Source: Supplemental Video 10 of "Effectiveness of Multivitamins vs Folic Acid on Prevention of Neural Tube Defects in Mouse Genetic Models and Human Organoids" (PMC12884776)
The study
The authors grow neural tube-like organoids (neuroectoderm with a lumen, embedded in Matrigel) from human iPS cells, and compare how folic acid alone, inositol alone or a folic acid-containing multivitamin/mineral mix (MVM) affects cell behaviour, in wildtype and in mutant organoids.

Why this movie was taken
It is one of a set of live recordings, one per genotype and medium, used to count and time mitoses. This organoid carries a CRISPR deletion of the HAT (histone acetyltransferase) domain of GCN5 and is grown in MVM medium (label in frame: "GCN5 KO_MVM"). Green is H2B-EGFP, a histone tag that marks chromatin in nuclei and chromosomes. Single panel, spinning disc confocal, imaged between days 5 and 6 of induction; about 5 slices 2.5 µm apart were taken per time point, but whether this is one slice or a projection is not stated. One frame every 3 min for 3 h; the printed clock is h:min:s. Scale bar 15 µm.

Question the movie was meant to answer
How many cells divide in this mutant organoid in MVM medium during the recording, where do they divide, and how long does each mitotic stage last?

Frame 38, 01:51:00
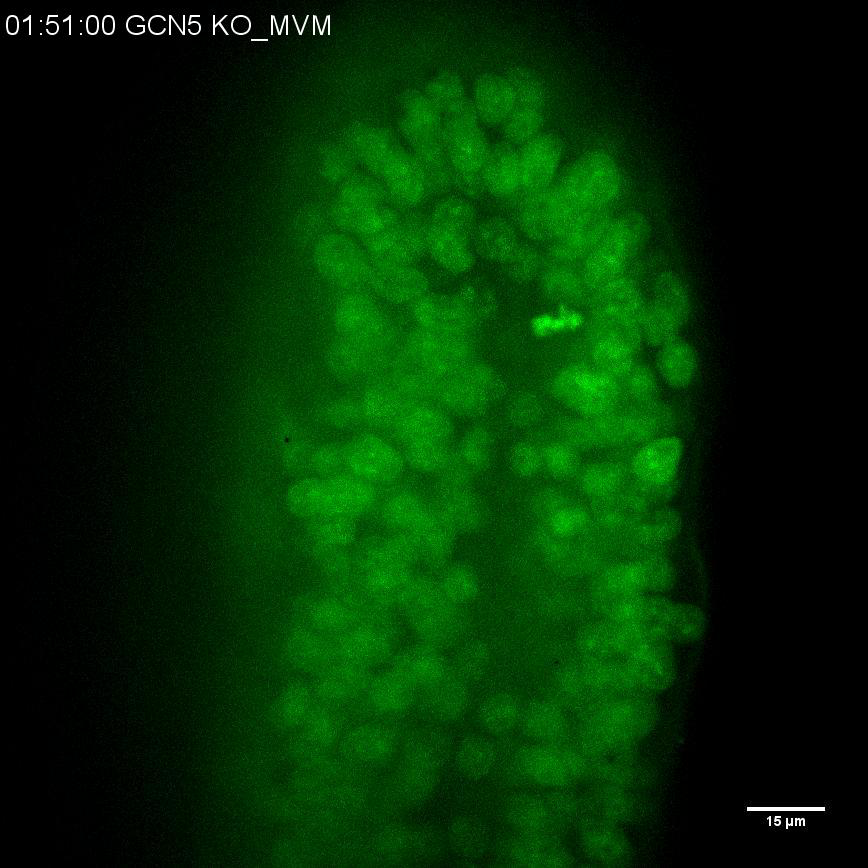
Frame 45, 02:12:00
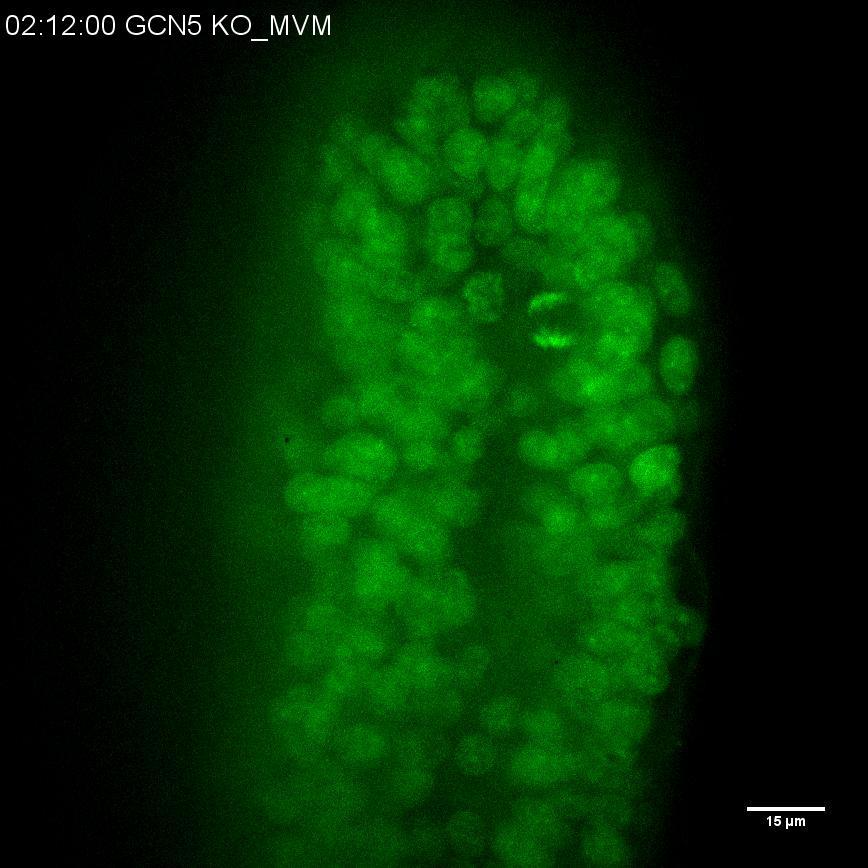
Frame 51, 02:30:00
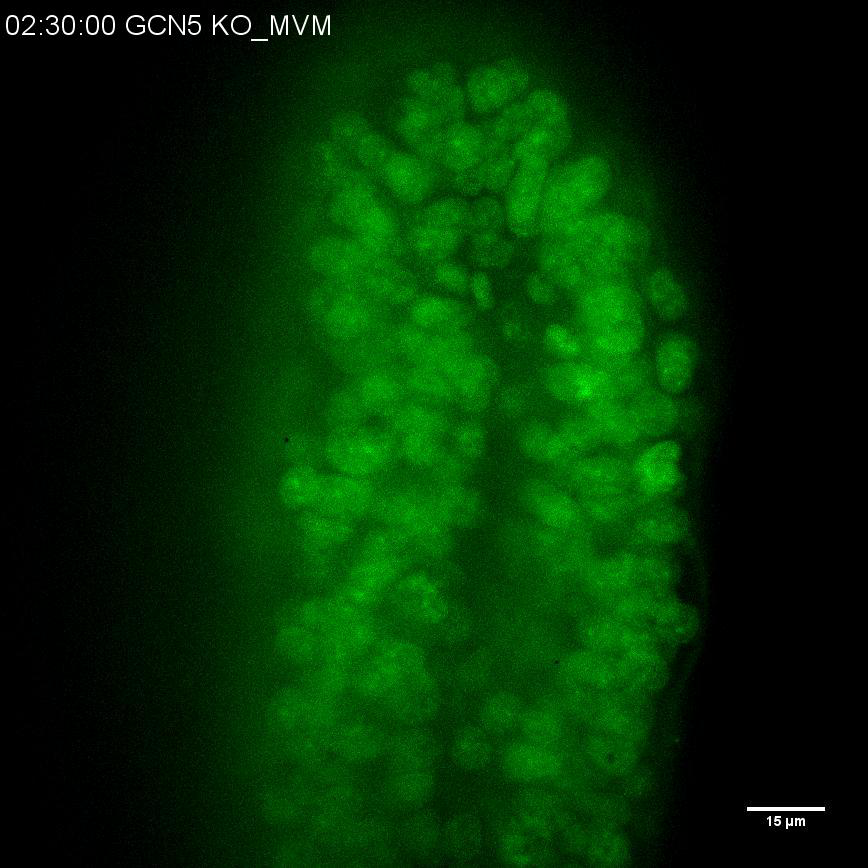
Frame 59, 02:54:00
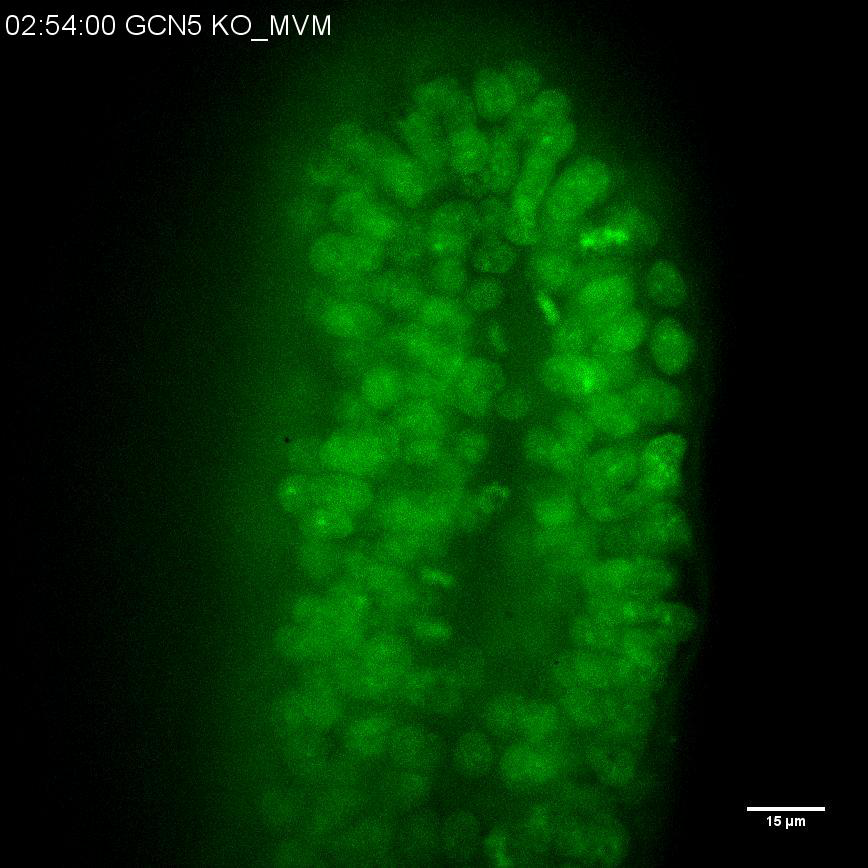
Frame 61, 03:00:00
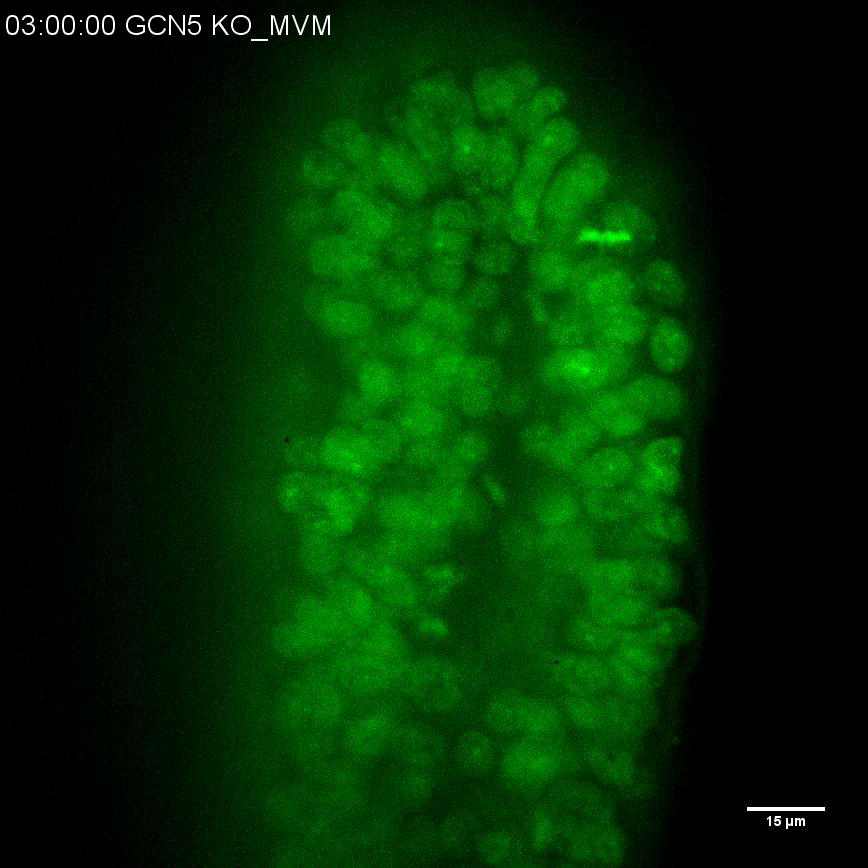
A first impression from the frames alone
A full metaphase plate forms nearly 20 µm from the visible lumen. Seen: ragged chromosomes sharpen from about 165 min, gather into a plate by 174 min and form a straight bar about 11 µm long at 180 min. The plate lies roughly radially, so its spindle would run along the wall, as in the apical planar divisions. Known: progenitors of this epithelium usually divide apically, and non-apical mitosis marks detached or committed progenitors in some systems. Inference: this is a non-apical progenitor or a nucleus that entered mitosis before finishing its apical migration. If truly basal, the planar-type orientation suggests that spindle alignment does not need proximity to the main lumen. A lumen branch out of plane could also explain it.

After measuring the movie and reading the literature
A cell divides away from the central cavity
In this neural tube-like organoid one cell lines up its chromosomes for division midway through the wall instead of beside the central cavity, and the authors' own plot of division positions already includes divisions like this with and without the mutation.

What cannot be settled comes first. This movie shows one plane or an undefined projection, with no apical marker, so whether the plate is non-apical in three dimensions is untested; so is the cell's identity.

Neural progenitors normally carry their nuclei to the lumen to divide. The first reader noted one forming its plate in the wall. That plate is real. Ragged chromosomes in frames 56-58 become a straight bar in frames 59-61, 10.2 to 10.9 µm long, the size of clear lumen-side plates here. There are no repeated frames. It is 1 of 17 detector tracks in this movie; the others were placed by eye near the lumen or at the frame edge.

The distance was overstated. The plate centre is 14-15.5 µm from the visible lumen and 8-12 µm from the outer edge, about 35-46% of wall height. The plate lies 15-18 degrees off radial, so its spindle would run along the wall. The movie ends before anaphase.

A second candidate in the outer wall, frames 10-24, was missed by the detector and is linked by eye. In the other movies, 1 of 5 has a confirmed case: wildtype V7, frames 35-36, with a plate 8-12 degrees off radial. Its lumen distance depends on the contour chosen (11-28 µm). V5, V8, V9 and V11 gave none by detector and sampled frames. Links to mutation or vitamins were not tested.

The best reading, about 75% likely, is an ordinary rare non-apical mitosis. Late migration and a committed progenitor cannot be separated, because the nucleus is blurred before frame 56. The main rival, about 20%, is a lumen roof or branch out of plane: the plate is level with the lumen tip. Actin images of other organoids, including mutant with MVM, show single elongated lumens, which weakens but does not exclude it.

The source paper already plots this class. Figure 5i-k gives the apical-basal position of mitoses, with many values below 100% and a minimum near 33% for mutant plus MVM. Cleavage angles are plotted separately in Figure 4, and Figure S8 covers only counts and timing. Zebrafish spinal cord and hindbrain have similar rare non-apical divisions.

What is left is whether wall mitoses keep planar spindles. Two of two measurable plates do in 2D, which is too few for a rule. The authors could plot their two existing measures against each other.

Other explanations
1) Lumen tip or side branch out of plane, so the plate is really apical: about 20%. For: level with the tip of the visible lumen (contour ends near y=245), dim nuclei in the tip; the V7 case is also at a rounded end. Against: no dark gap beside the plate; actin images show a single elongated lumen, including mutant + MVM organoids (Fig 3l; Fig 2k; V1). Those are other organoids, so this does not exclude it here.
2) Late interkinetic migration, and 3) committed or detached progenitor: subtypes of the best explanation, not separable. For 2, centroid shift is under 1 µm in frames 59-61, which says nothing about earlier migration. For 3, TUJ1-positive cells rise in the mutant but MVM lowers them (Fig 4h).
4) Apoptotic debris: under 3%; ragged chromosomes become a normal-sized plate, while debris stays as blobs.
5) Imaging artefact: under 2%.

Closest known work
Nearest: PMC12884776 (opened, source). Same organoids, same class of non-apical mitoses plotted; left over is only orientation as a function of position. PMC5356445 (opened, passages): zebrafish spinal cord and hindbrain contain a small fraction of non-apical progenitors, defined as at least one nucleus from the apical surface, many expressing Vsx1, some Olig2. Same: rare wall mitoses; differs: fish, with identity markers. PMC8652271 (opened, passages): in curved cochlear epithelium nuclei stall luminally and mitoses are luminal, so it does not explain a mid-wall mitosis at a curved end. Search openings only, not opened: PMC10609122 (vinculin loss slows apical nuclear migration), PMC4742793 (integrin beta-1 activation raises non-ventricular mitoses in chick), PMC12871468 (spindle reorientation induces basal progenitors in mouse).

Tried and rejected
Debris, drift, frame repeats. Backtracking the nucleus: inconclusive. Genotype- or medium-specificity: not tested by these movies, and not suggested, since wildtype V7 has a similar plate. V8 and V9 outer-wall detector hits: judged mostly persistent bright debris or lumen-border divisions. Detector counts include false hits and miss faint cases, so not used as rates. Automatic lumen distance per track failed for many tracks. V1 actin movie (already on disk): too low in magnification to place single mitoses.

